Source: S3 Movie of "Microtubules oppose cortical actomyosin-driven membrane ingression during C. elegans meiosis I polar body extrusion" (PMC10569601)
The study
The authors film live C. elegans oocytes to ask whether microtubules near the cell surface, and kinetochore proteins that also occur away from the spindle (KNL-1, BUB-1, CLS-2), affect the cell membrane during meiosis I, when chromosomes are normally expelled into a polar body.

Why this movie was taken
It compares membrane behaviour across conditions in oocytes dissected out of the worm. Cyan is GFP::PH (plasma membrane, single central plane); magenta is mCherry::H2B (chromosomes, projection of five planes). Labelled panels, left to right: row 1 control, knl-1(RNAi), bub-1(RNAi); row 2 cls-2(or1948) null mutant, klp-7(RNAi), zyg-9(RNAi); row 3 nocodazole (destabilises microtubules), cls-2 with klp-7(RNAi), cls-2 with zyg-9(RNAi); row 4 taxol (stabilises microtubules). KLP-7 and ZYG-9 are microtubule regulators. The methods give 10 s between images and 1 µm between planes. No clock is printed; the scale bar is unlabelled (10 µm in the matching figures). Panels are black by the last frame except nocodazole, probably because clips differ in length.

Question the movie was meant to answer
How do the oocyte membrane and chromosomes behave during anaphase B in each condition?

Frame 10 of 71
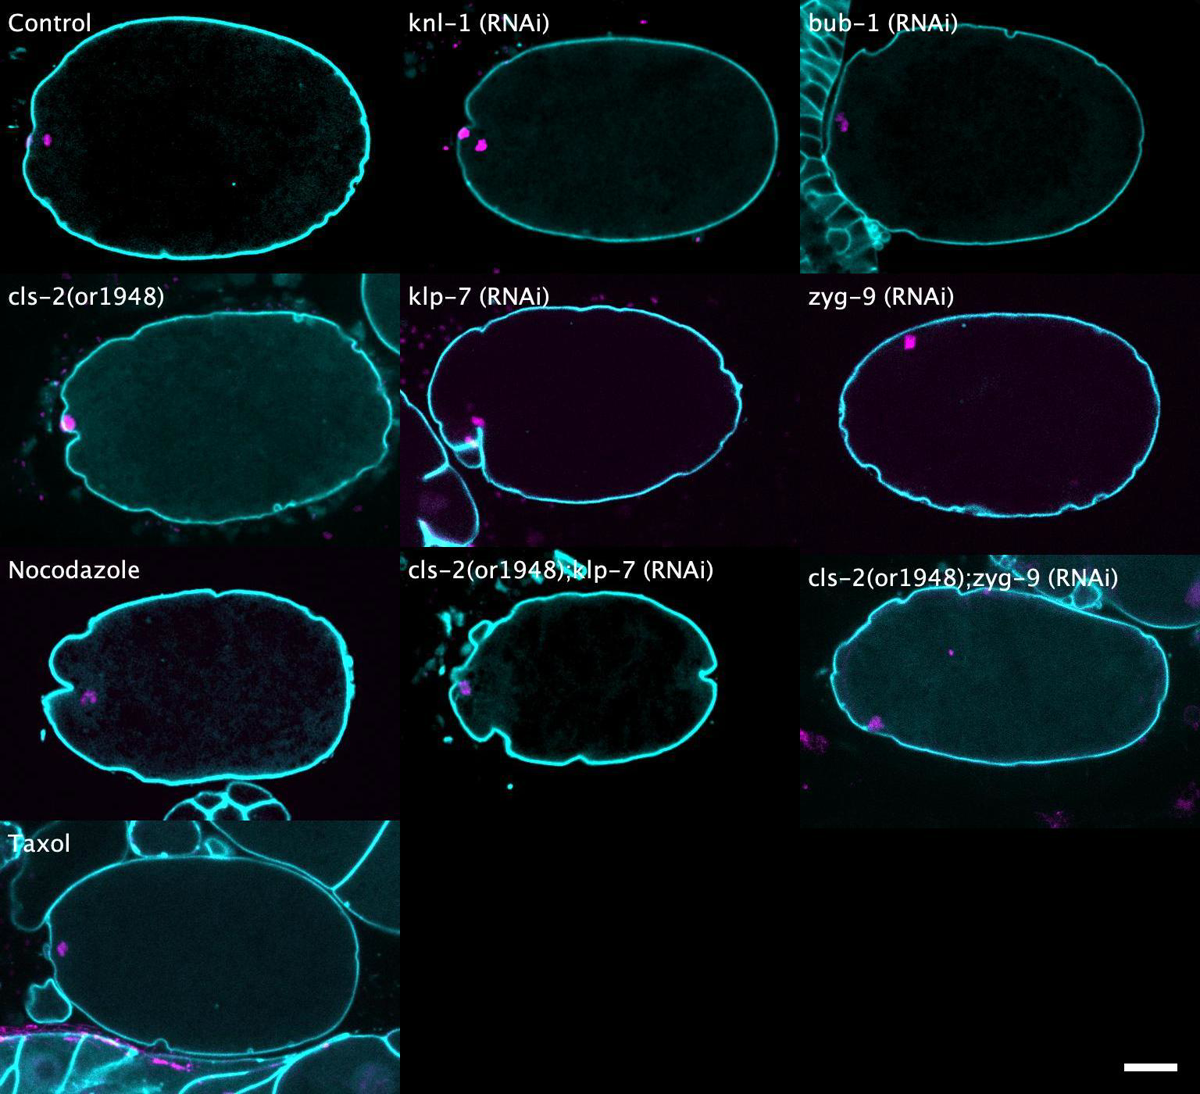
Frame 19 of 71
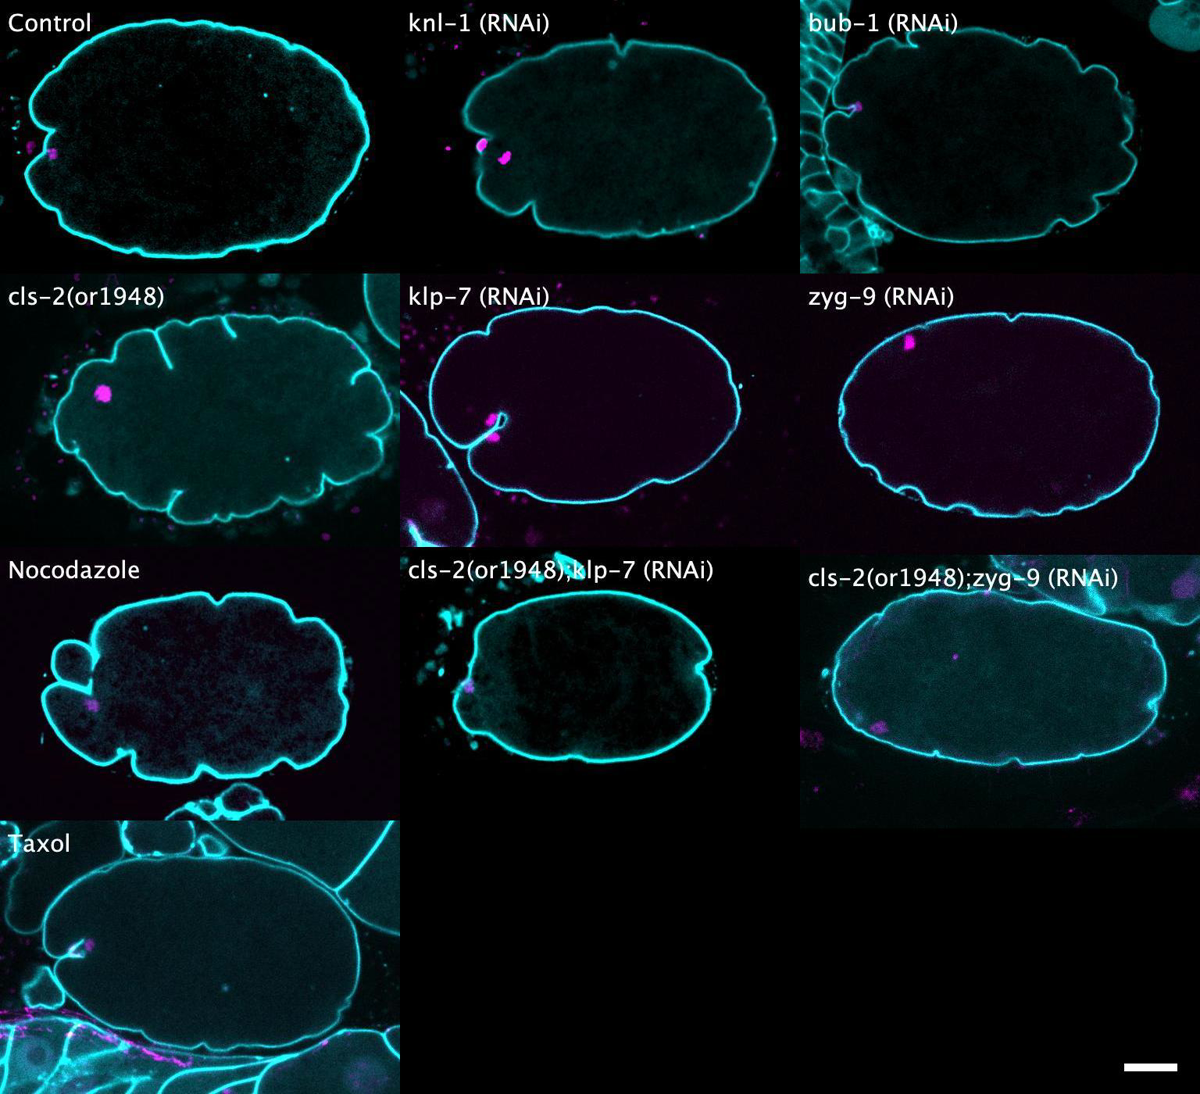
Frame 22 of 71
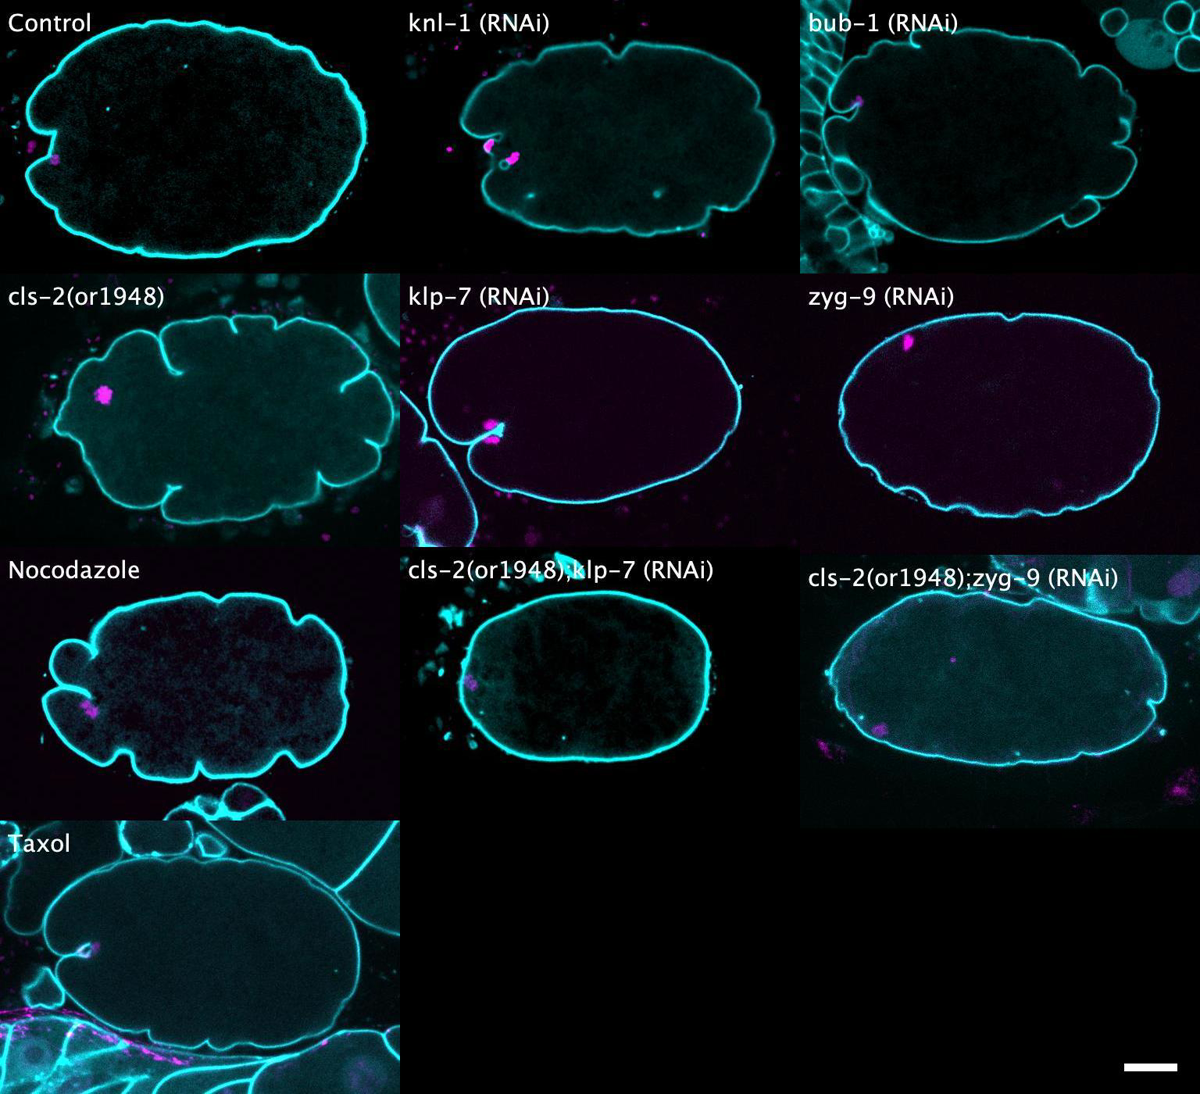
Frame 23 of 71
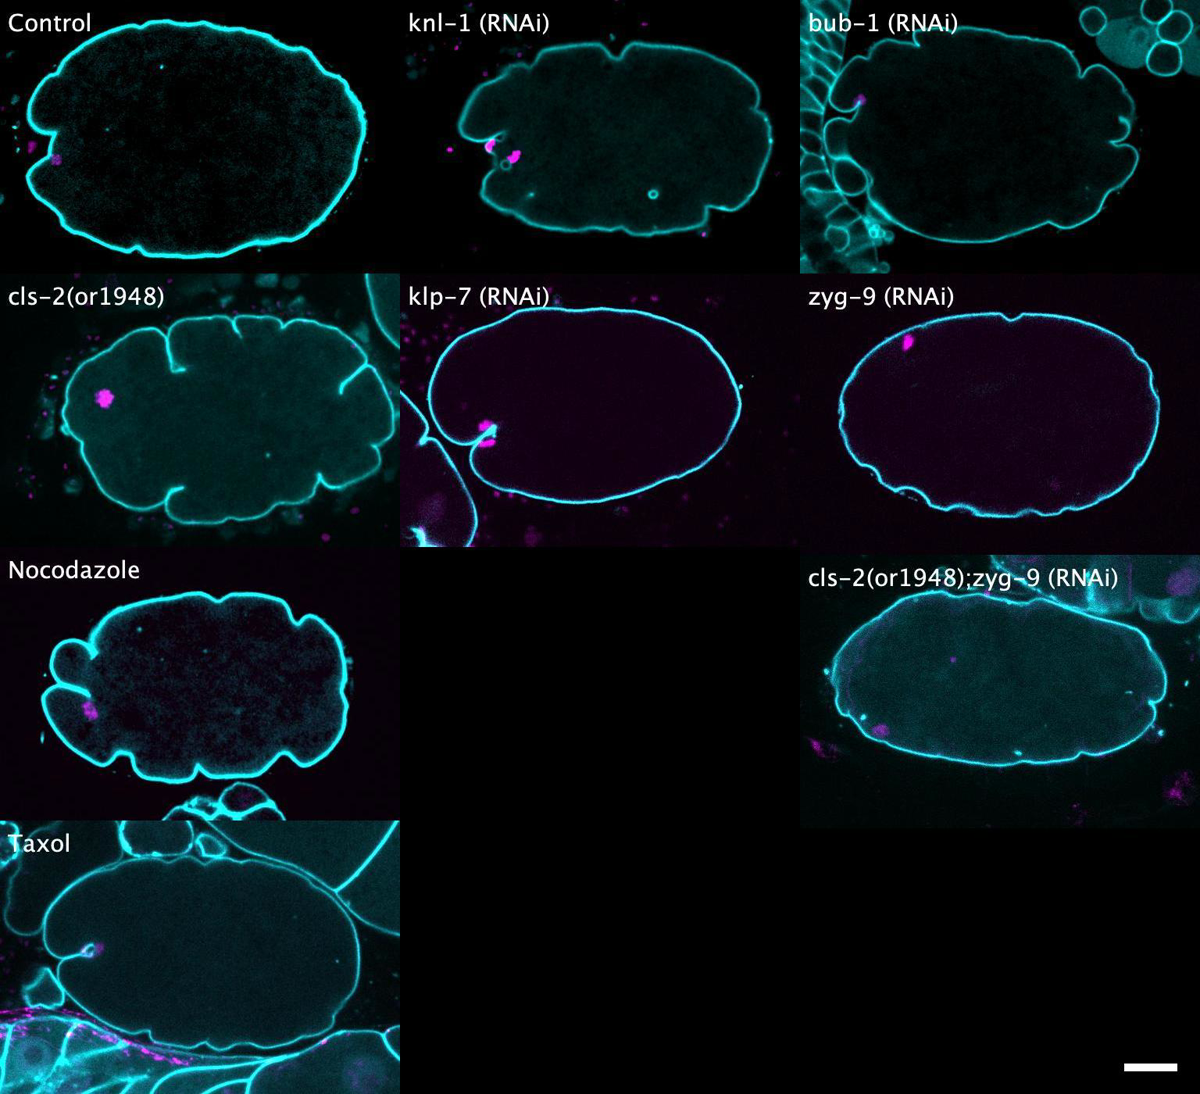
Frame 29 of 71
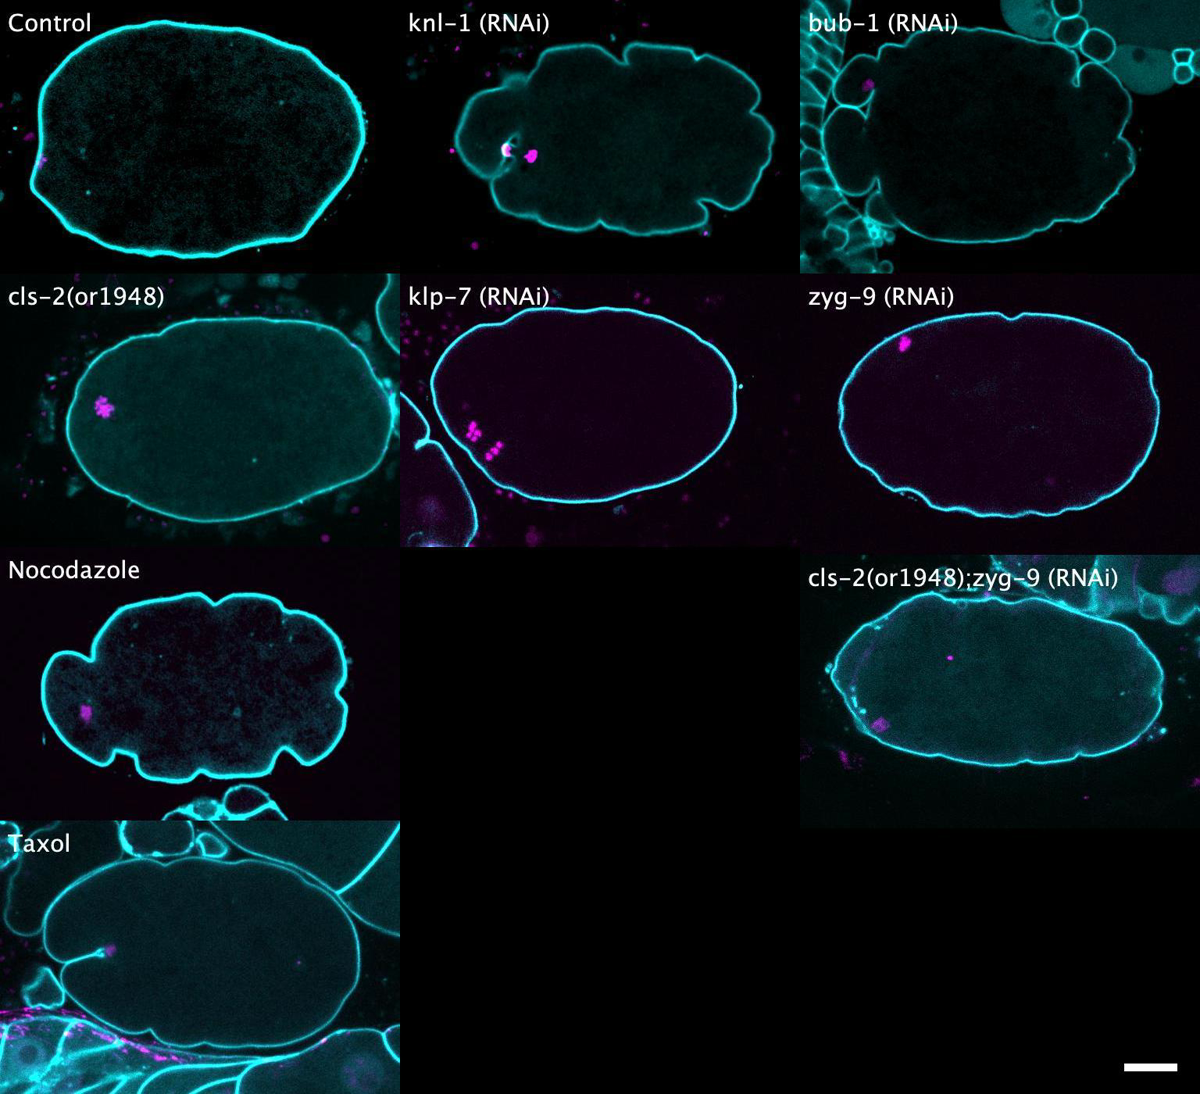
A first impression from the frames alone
Without a functional spindle, one deep cleft forms beside the chromosomes first, rounds off a chromosome-free lobe, then fully reopens. Seen: a single indentation appears next to the chromatin by about frame 5, while the rest of the membrane is nearly smooth. It deepens into a cleft and rounds off a narrow-necked lobe lacking chromosomes (frames 15-27). The lobe merges back by about frame 29. Known: polar-body furrows are normally positioned with the spindle. Inference: a chromatin-derived or pre-existing cortical cue may focus contraction here and come close to building an empty polar body. The cleft's later opening suggests that what is missing is coupling to chromosomes or ring closure, rather than contractility. Residual microtubules are possible.

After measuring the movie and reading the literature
Drug-treated egg nearly pinches off empty lobe
In one worm egg cell treated with a microtubule-destroying drug, the surface folded in beside the chromosomes before anywhere else, almost pinched off a lobe with no visible chromosomes, then opened again; the authors already report infoldings near the chromosomes and failed division, and none of the six other drug-treated cells they trace shows such a deep cleft at that end.

The cause of this cleft cannot be tested here: no file gives myosin, RhoA, tubulin or a full z-stack for this oocyte, and no nocodazole oocyte with chromatin away from the pole was found. What can be tested is whether it is there, and whether other cells repeat it.

Polar bodies normally form when a furrow positioned with the spindle pinches off chromosomes. The reader noticed that after nocodazole one cleft still formed next to the chromosomes, nearly cut off an empty lobe, and reopened. The pixels support this in the movie's single nocodazole oocyte. No ingression reaches 1 µm in frames 1-3; the first, in frame 4, is about 4 µm from the chromatin. Flank ingressions follow around frames 11-13, and the cleft reaches 8.6 µm. With a second notch it bounds a lobe about 6 µm wide whose in-plane neck falls below 1 µm in frame 18 and is back to about 5 µm by frame 22. The lower cleft vanishes between frames 27 and 29, while the upper notch persists. Only one plane is shown, so that loss may partly be a fold leaving the plane. The chromatin shifts about 4.4 µm as the cleft advances and does not return.

Other cells mostly speak against a rule. None of six published nocodazole projections has a deep anterior cleft, making it 1 of 7 membrane-labelled cells. The S4 tubulin oocyte furrows first on its flanks. Fig 8B's oocyte does indent early at the anterior end, without an empty lobe.

Nor can this movie show that chromatin positions the furrow: chromosomes, anterior cortex and any earlier spindle imprint coincide. The zyg-9 oocyte, with off-pole chromatin, furrows first about 24 µm away from it, though its microtubules are present. An earlier worm paper suggests chromatin cues are not needed for ring assembly. Mouse eggs do make a chromosome-induced cap under nocodazole, but not this cleft.

The simplest account, largely inferred, is residual polar-body furrowing on a cortex that folds too easily, with no spindle to centre or stabilise it; chance placement of one deep fold is a live rival. The source paper already states the core: near-chromosome ingressions persist, extrusion always fails (0 of 14), and deep ingressions form throughout. It and its 2020 predecessor describe regressing furrows in related mutants. What remains is an unremarked detail from one cell: the order of events, the near-closed empty lobe and the shifted chromatin.

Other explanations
1. Chromatin cue positions the furrow (about 15%). For: first ingression about 4 µm from chromatin; mouse eggs make chromosome-induced cortical cap protrusions under nocodazole. Against: RAN-1 knockdown in C. elegans does not block extrusion, from which the 2020 paper suggests chromatin cues are not required for ring assembly; in the zyg-9(RNAi) panel, with off-pole chromatin, the first ingression over 1 µm is about 24 µm from it (one oocyte, microtubules present); 0 of 6 projections repeat the cleft.
2. Random placement of one of several deep ingressions (about 20%). For: the six projections have no deep anterior trace and their larger traces are mostly on the flanks; S4 nocodazole furrows first on the flanks. Against: the Fig 8B oocyte's early anterior indentation and the authors' statement.
3. Residual spindle microtubules (about 5%). For: tubulin reduced on average, not shown absent in this cell. Against: no fibres or spindle visible in the separate S4 oocyte.
4. Out-of-plane movement explains the abrupt loss in frames 27-29. It concerns how the opening is read, not cleft formation, and is not excluded: the frame 28 remnant fits a fold leaving the plane.

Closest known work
Nearest is the source itself, PMC10569601 (opened, passages): same nocodazole experiment; near-chromosome ingressions, deep furrows and universal failure. Left as new: one cell's order of events, near-closed empty lobe and lasting chromatin displacement.
- PMC7571700 (opened, passages): nearest other paper. In C. elegans cls-2, mei-1 and klp-18 oocytes, furrows form near abnormal spindles, often constrict, then regress, sometimes releasing chromosomes into the cytoplasm. Same: furrowing then regression. Differs: mutants, not a drug; the pinched lobes described contain chromosomes.
- PMC3179692 (opened, passages): mouse eggs form a chromosome-induced cortical cap protrusion under nocodazole, with furrowing assigned to the spindle midzone. Differs: species; a cap, not a cleft.
- PMC7162913 (not opened; abstract opening): low-dose nocodazole in mouse IVF leads to whole oocyte chromosome sets being extruded, the opposite outcome.

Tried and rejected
- Splice or focus jump as the cause of cleft formation: rejected; formation is gradual over frames 4-20. Loss in frames 27-29 is abrupt and could be out of plane.
- Threshold artefact in neck closure: two thresholds agree on a minimum at frame 18, but saturated, thick membrane signal makes the sub-micron width unreliable.
- Automatic first-ingression scoring in all ten panels: usable in four (control, knl-1, zyg-9, nocodazole). bub-1, klp-7 and taxol leaked into neighbouring tissue, cls-2;zyg-9 leaked and flickered, cls-2 flickered near threshold, cls-2;klp-7 was already indented in frame 1. An earlier run crashed. Of the four, the first persistent ingression is at the chromosome end near chromatin in three (control, knl-1, nocodazole) and not in zyg-9; in control a transient 1.2 µm ingression at the lower left came first (frame 8).
- S6 as a membrane test: rejected, KNL-1 label only.

